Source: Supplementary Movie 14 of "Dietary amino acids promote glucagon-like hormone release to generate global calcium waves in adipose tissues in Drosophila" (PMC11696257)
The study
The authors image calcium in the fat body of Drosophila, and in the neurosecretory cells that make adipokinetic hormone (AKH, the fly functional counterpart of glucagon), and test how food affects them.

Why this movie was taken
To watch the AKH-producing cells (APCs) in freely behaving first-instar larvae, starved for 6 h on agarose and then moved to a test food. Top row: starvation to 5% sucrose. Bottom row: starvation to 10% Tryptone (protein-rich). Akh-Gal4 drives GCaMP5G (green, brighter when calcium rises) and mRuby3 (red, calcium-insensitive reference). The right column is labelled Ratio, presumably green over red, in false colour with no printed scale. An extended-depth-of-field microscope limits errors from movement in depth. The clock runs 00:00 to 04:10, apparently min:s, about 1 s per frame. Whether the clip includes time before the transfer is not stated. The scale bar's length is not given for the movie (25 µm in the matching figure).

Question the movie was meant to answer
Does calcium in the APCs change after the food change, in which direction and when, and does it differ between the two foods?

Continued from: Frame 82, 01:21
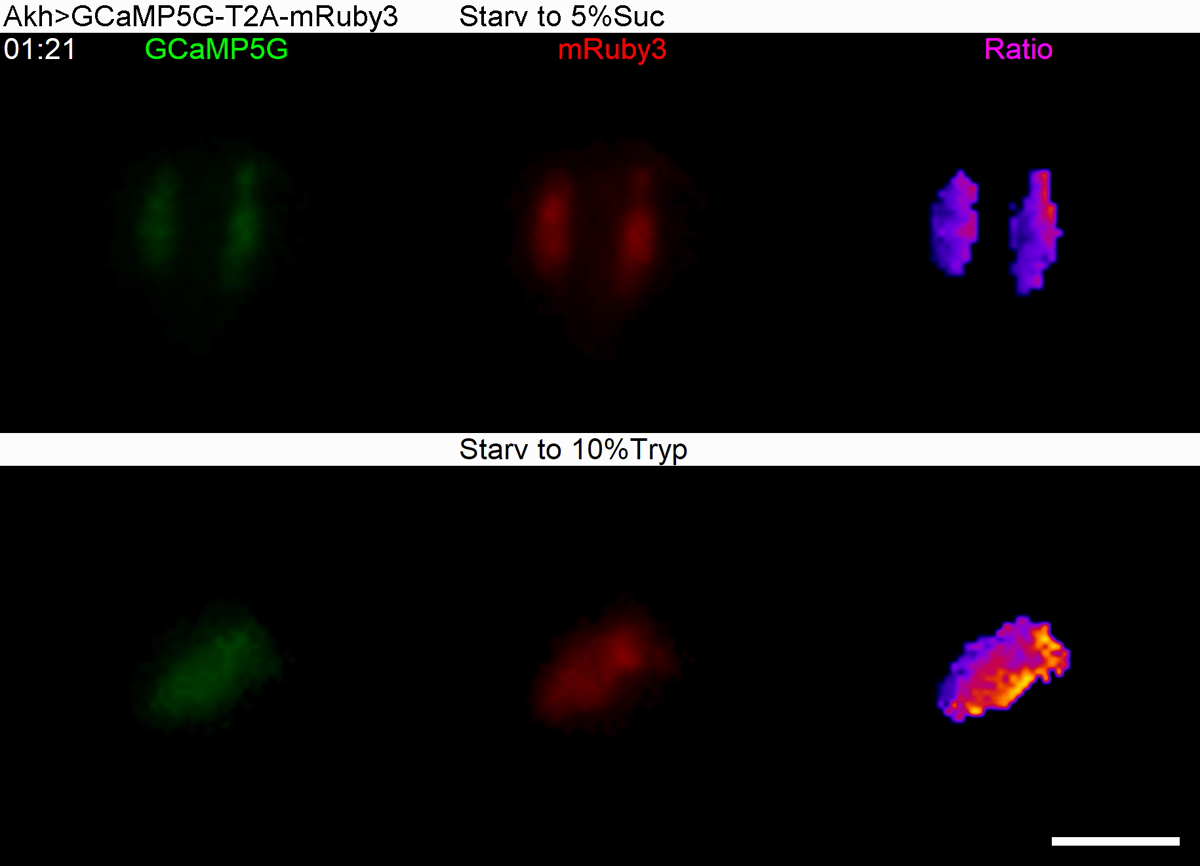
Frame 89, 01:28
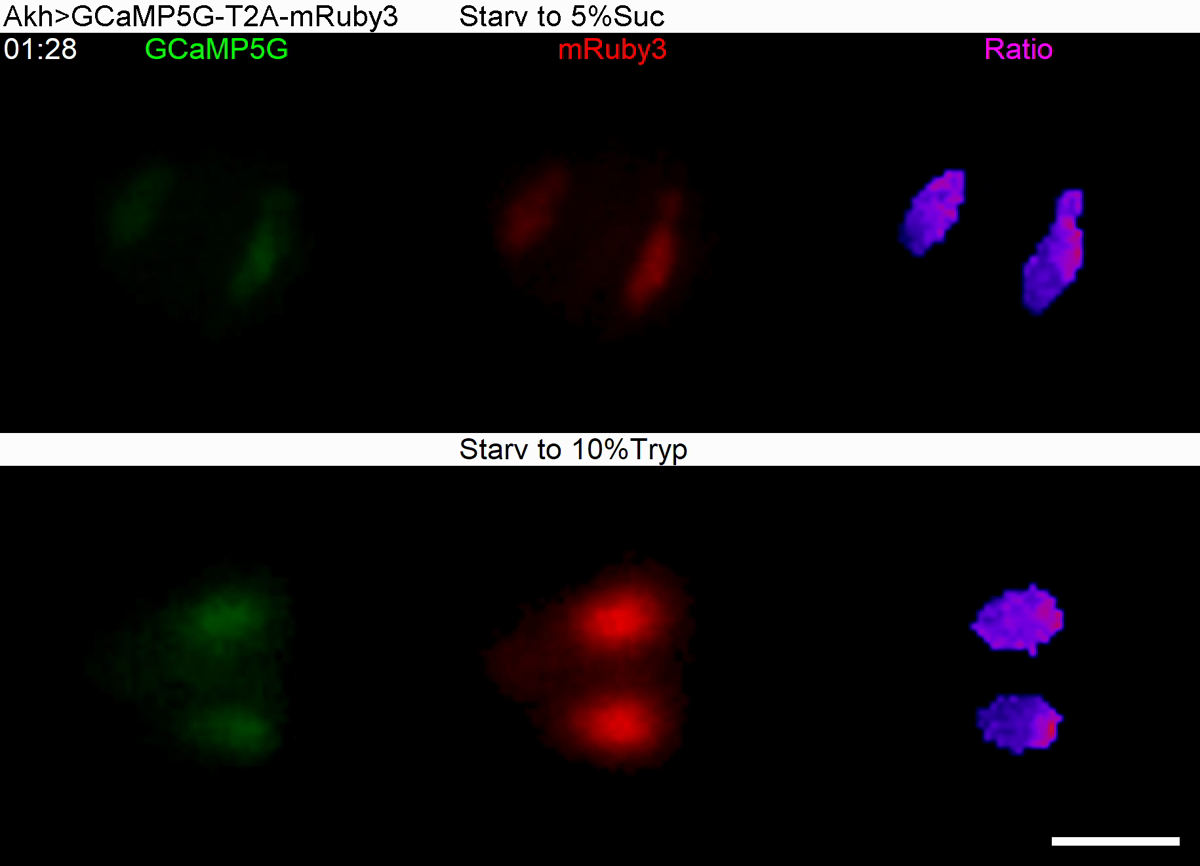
The sucrose larva's AKH cells have stayed fairly quiet: both lobes keep a low ratio from 81 to 88 s, with GCaMP5G faint while mRuby3 remains clear. The recovery that began at 79 s did not grow, but it did not reverse either: calcium reads about 40% above the 72–78 s trough, though still well below the opening level. Suppression therefore looks like a maintained but partial state, as expected if sugar is reducing excitation without silencing the cells.

The tryptone larva's cells hold elevated calcium until 87 s. At 86 s the lobes turn into a V-shaped view and both are raised across most of their area, so the rise is not just the edge misalignment that weakened the 81 s reading. At 87 s GCaMP5G brightens most in one lobe, possibly a burst.

Both lobes then drop sharply within one second, to about the early low level. GCaMP5G does dim, which fits calcium clearance after a burst, but mRuby3 brightens at the same time, so movement or focus probably exaggerates the fall. Whether calcium rebounds will tell.

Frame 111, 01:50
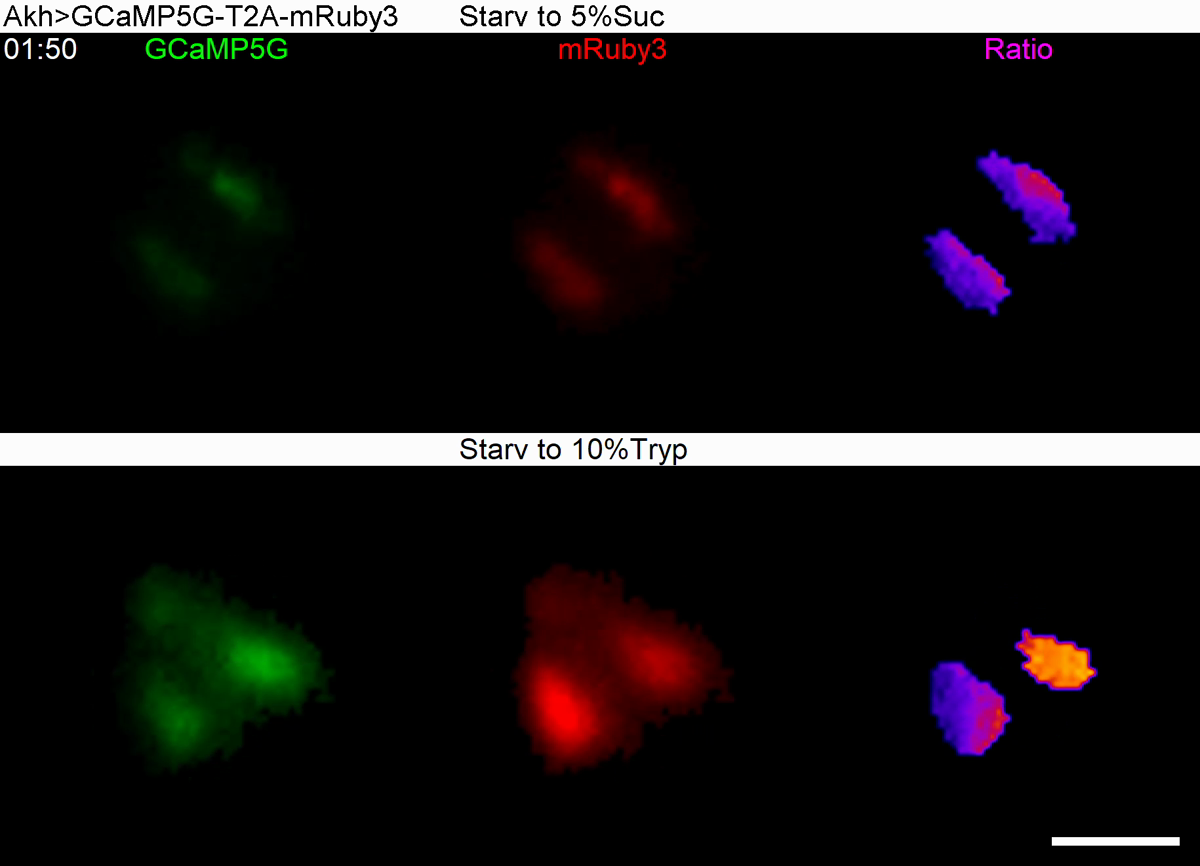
The tryptone larva's AKH cells have rebounded, so the drop at 88 s was a brief dip rather than the end of the response. By 91–92 s both lobes have a high ratio, and short highs follow at 96–97 and 101 s, separated by moderate readings. When mRuby3 is as bright as it was early in the recording, as at 103 and 107 s, GCaMP5G is now brighter, so the raised level itself is real and fits continued, possibly amino acid-driven calcium entry. The short highs are less secure, since movement alone makes the ratio vary by about a fifth from second to second in both larvae.

The lobes then diverge. At 105–106 s one is high and its partner low, and at 110 s the contrast is again strong, possibly with the roles swapped as the larva turns. GCaMP5G is brighter in the high lobe, but mRuby3 is brighter in the low one, so independent firing is possible but movement may exaggerate it.

The sucrose larva's cells remain mostly quiet, with clear mRuby3 and faint GCaMP5G. One lobe shows small local rises at 103 and 110 s, with a return to low between them. Suppression has therefore lasted over 30 s without abolishing all activity.

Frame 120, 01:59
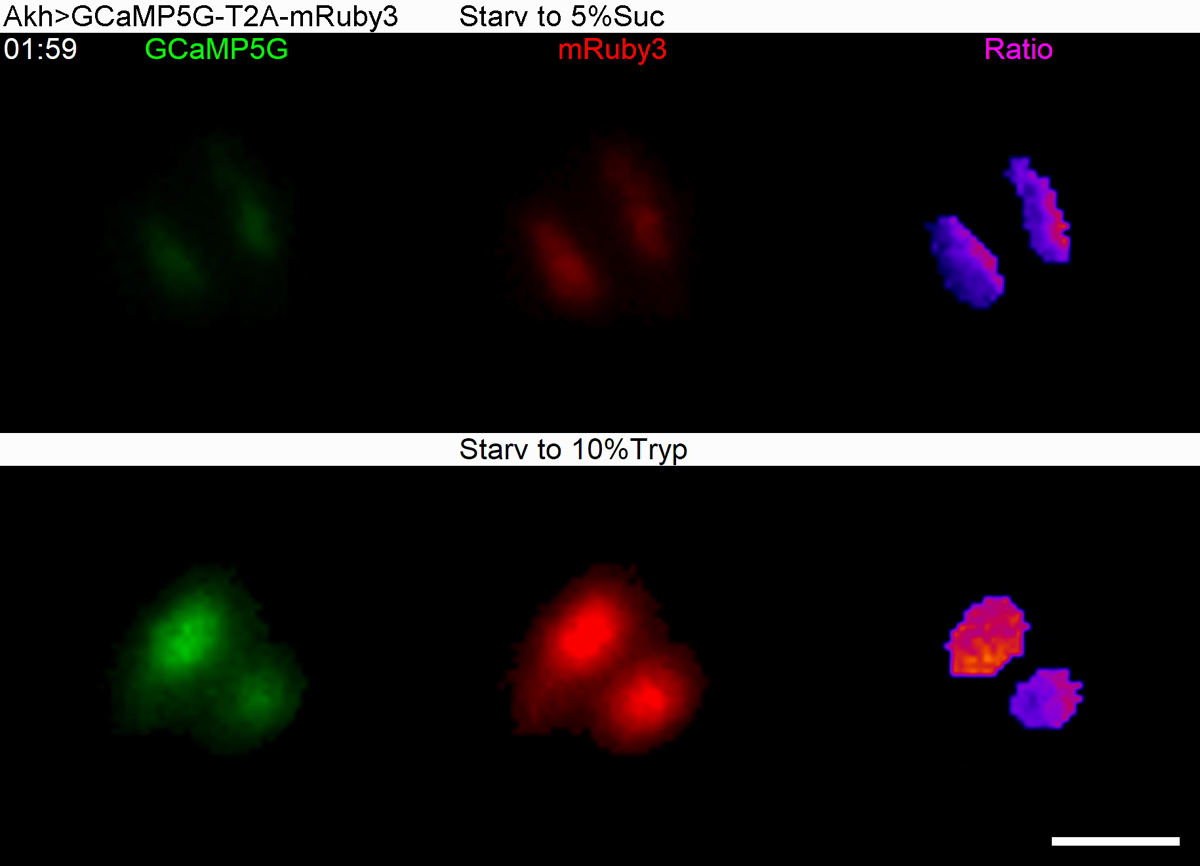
The tryptone larva's AKH cells probably raise calcium again in both lobes. The ratio is modest in both at 112 s, climbs in one lobe at 113 s, and is high across both at 114 s, reaching the top of the scale in the first. It drops for a second at 115 s, while the lobes merge in projection, returns high in both at 116 s, and eases by 118 s. Between 113 and 114 s GCaMP5G brightens by about a third while mRuby3 dims only slightly, so calcium probably did increase. The step from 112 to 113 s coincides with a much larger loss of mRuby3, so movement or focus inflates the whole climb. A shared, possibly amino acid-driven excitation would fit both lobes taking part, and weakens the case for independent firing at 110 s.

The further fall at 119 s is less certain as calcium clearance: GCaMP5G stays bright in one lobe while mRuby3 strengthens sharply in both as the larva turns.

The sucrose larva's cells stay suppressed. The local rise at 110 s is gone by 113 s, and the slight increase at 119 s is mostly along one edge.

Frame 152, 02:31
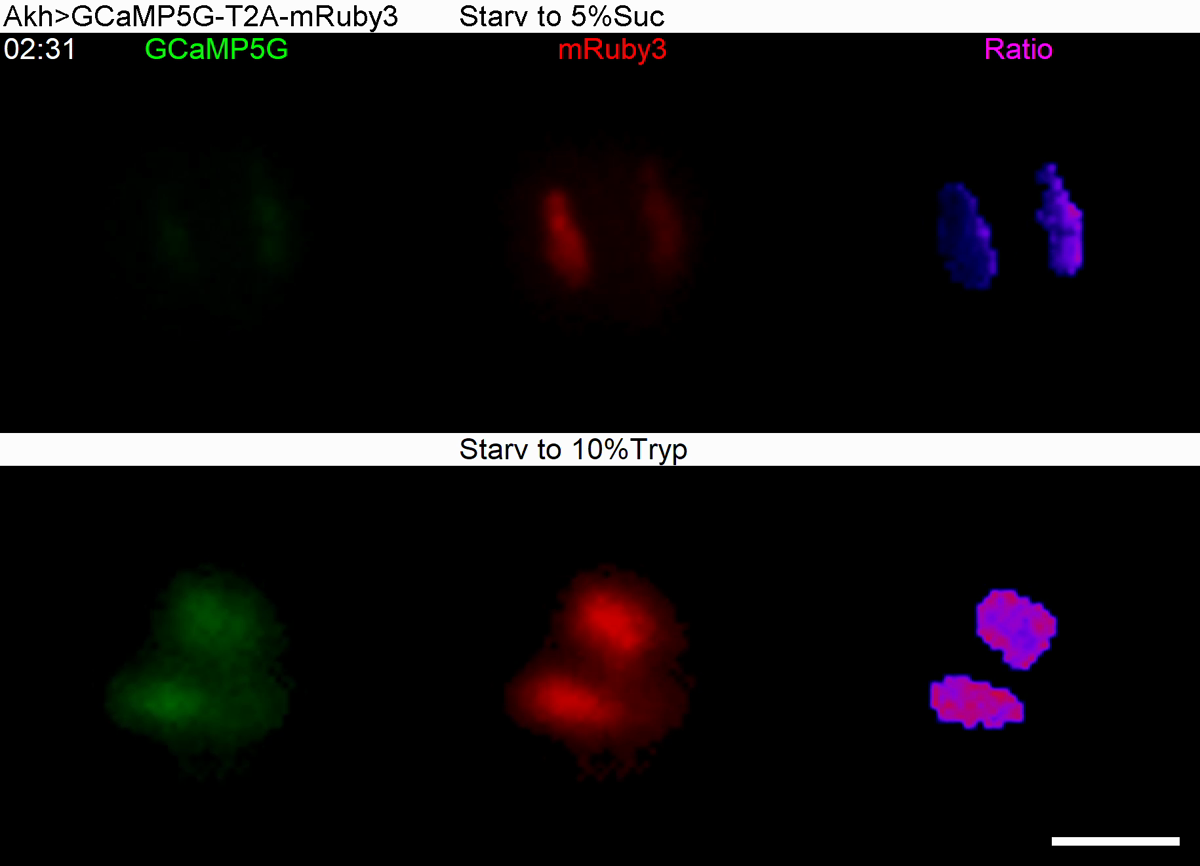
The sucrose larva's AKH cells take a second step down. After the edge increase at 119 s they hold a low plateau, with slight local activity at 127 and 143–144 s, and then from about 146 s GCaMP5G falls by a further half within some 5 s while mRuby3 stays clear. By 151 s it is barely detectable, and one lobe reads lowest although its mRuby3 is strong, so calcium is low where the reporter is plainly present. The partner's slightly higher ratio comes with dim mRuby3 and is weak evidence of activity. A staged fall fits sugar reducing excitability progressively, for instance as more of it is taken up, but the stages could also be spontaneous.

The tryptone larva's cells stay raised but unevenly. One lobe reaches the top of the scale at 121 s, with the brightest GCaMP5G of this stretch, its partner is high at 123 s, and the first again at 124 s. From about 130 to 148 s the level is lower, with short highs in one lobe at 133 s and in both at 141 s. One lobe is high again at 150 s when its mRuby3 is dim. By 151 s both are evenly moderate, so edge misalignment cannot explain this level. The sag could be adaptation or a lull; one dip does not decide.

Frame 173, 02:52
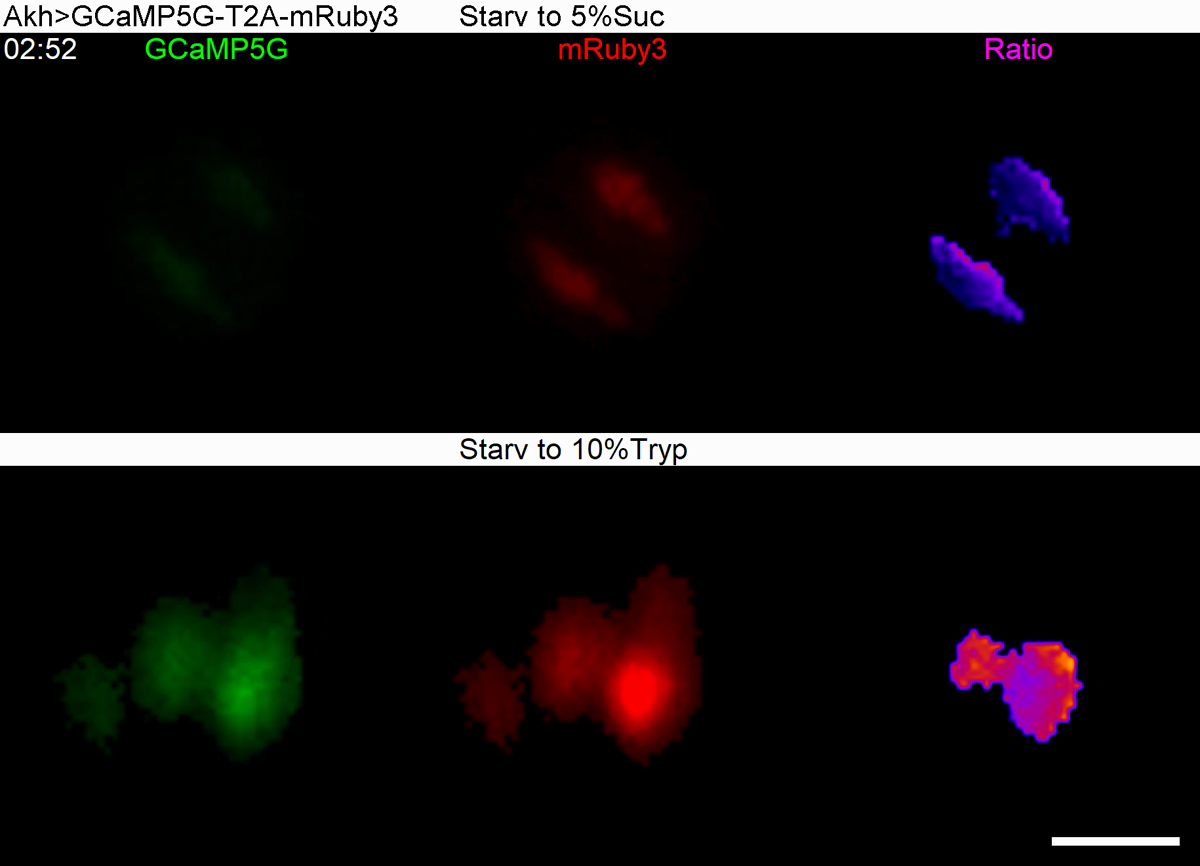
The tryptone larva's AKH cells return to a firmly raised level, so the sag before 151 s was not lasting adaptation. One lobe leads at 154–158 s, with GCaMP5G brighter than at 151 s while mRuby3 is similar, which supports a real calcium rise; its partner is moderate. Both are high at 161 and 163 s. The course is not a smooth climb: both drop to near the early low level at 164 s and again partly at 167 s, each time as mRuby3 brightens, and both are high at 168–170 s as mRuby3 dims by about half. These opposite swings suggest that movement or focus shapes the dips and peaks, while the average stays nearly twice the early level. Repeated calcium entry, possibly amino acid-driven, fits that average. By 172 s the ratio has partly fallen, but GCaMP5G stays bright while mRuby3 strengthens sharply in one lobe, so how much calcium has cleared is uncertain.

The sucrose larva's AKH cells stay suppressed: both lobes read low throughout with clear mRuby3, and the slight increase at 172 s lies mainly along one edge. They have held the lower level reached near 150 s without recovering.

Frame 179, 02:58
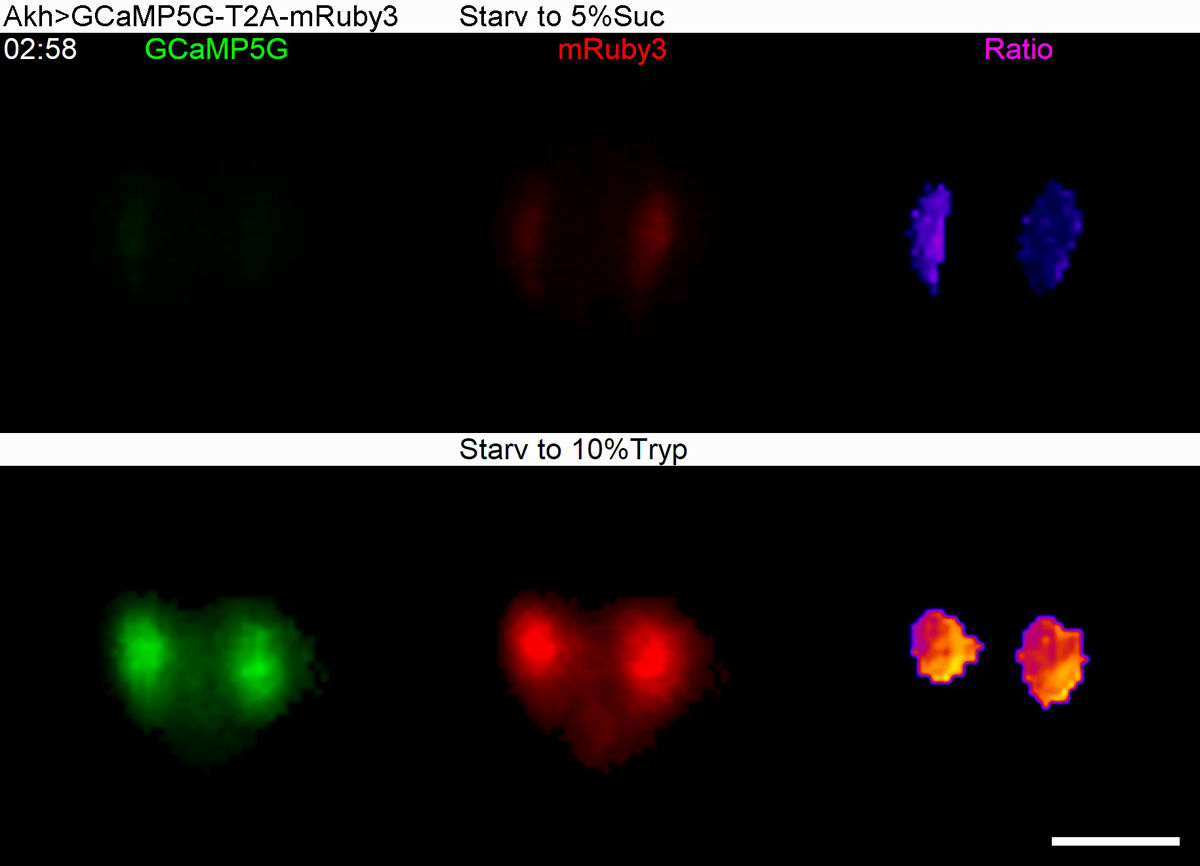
The tryptone larva's AKH cells have not cleared their calcium: the burst eases only to a moderate level, then strengthens again. While the lobes overlap at 173–174 s, the high values lie toward one side and say little about calcium, but once they separate at 175 s both are clearly raised. One lobe nears the top of the scale at 177 s, and its partner joins it at 178 s. GCaMP5G brightens strongly in both while mRuby3 is also bright, so this peak, unlike many earlier ones, cannot be put down to dim mRuby3. That makes a real rise more likely, probably repeated calcium entry under a shared, possibly amino acid-driven excitation, with one lobe leading. The highest values again face the same side in both lobes, so misalignment still adds to the peak.

The sucrose larva's AKH cells stay suppressed, with GCaMP5G almost absent. One lobe reads slightly higher at 178 s, but its mRuby3 is dimmer, so this is weak evidence of recovery.

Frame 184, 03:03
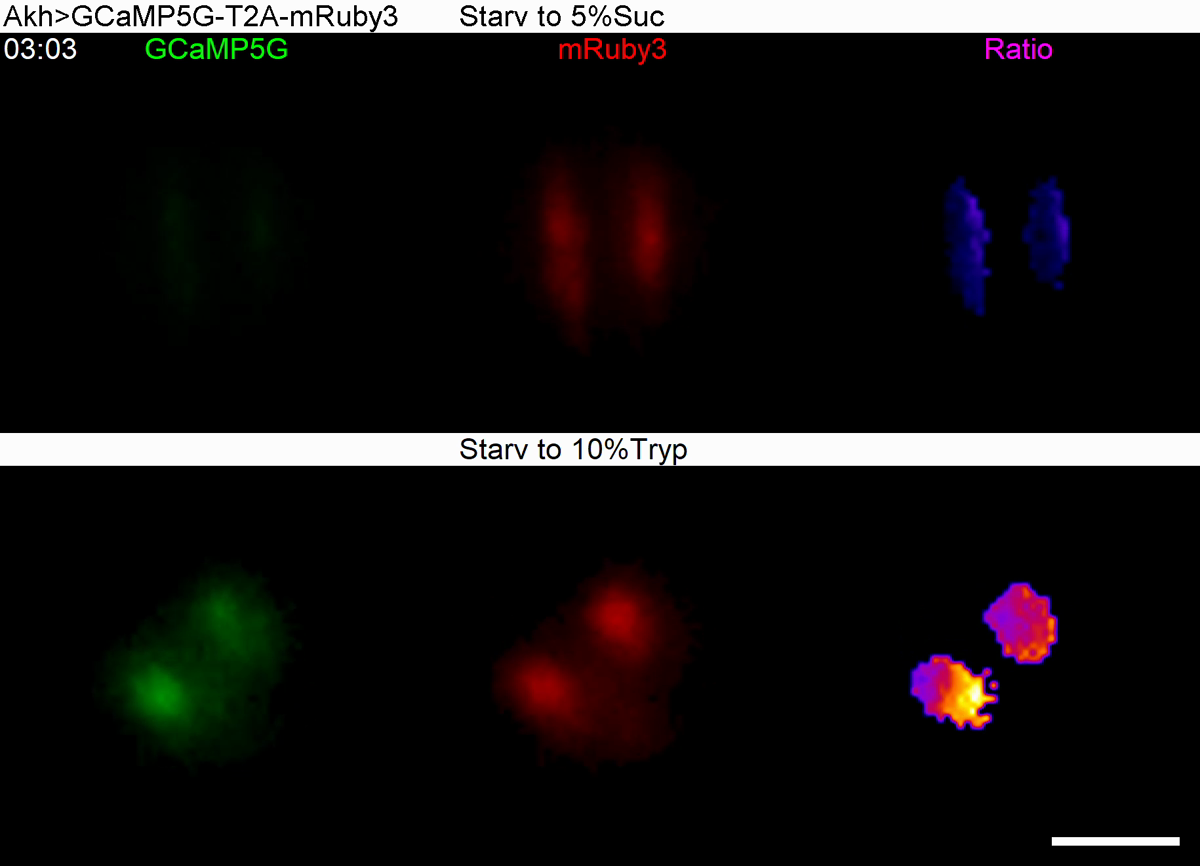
The tryptone larva's AKH cells keep their calcium raised but do not climb further, so the 178 s peak looks like the crest of a burst on the elevated baseline. One lobe reaches the top of the scale at 179 s while its partner drops to moderate. The two are close again at 180–181 s, and both are high at 182 s. By 183 s GCaMP5G has dimmed in both, more in the partner, which fits partial calcium clearance, though mRuby3 has dimmed too. The first lobe then has brighter GCaMP5G without more mRuby3, so it may be more active. Its steep low-to-high gradient, however, follows a shift of GCaMP5G relative to mRuby3, so the extreme values are probably misalignment.

The sucrose larva's AKH cells remain suppressed. The slight elevation at 178 s is gone one second later, confirming that it was not recovery, and by 183 s mRuby3 is clear in both lobes with GCaMP5G barely visible. Low calcium has now lasted about 110 s, as expected if sugar keeps the cells less excitable.

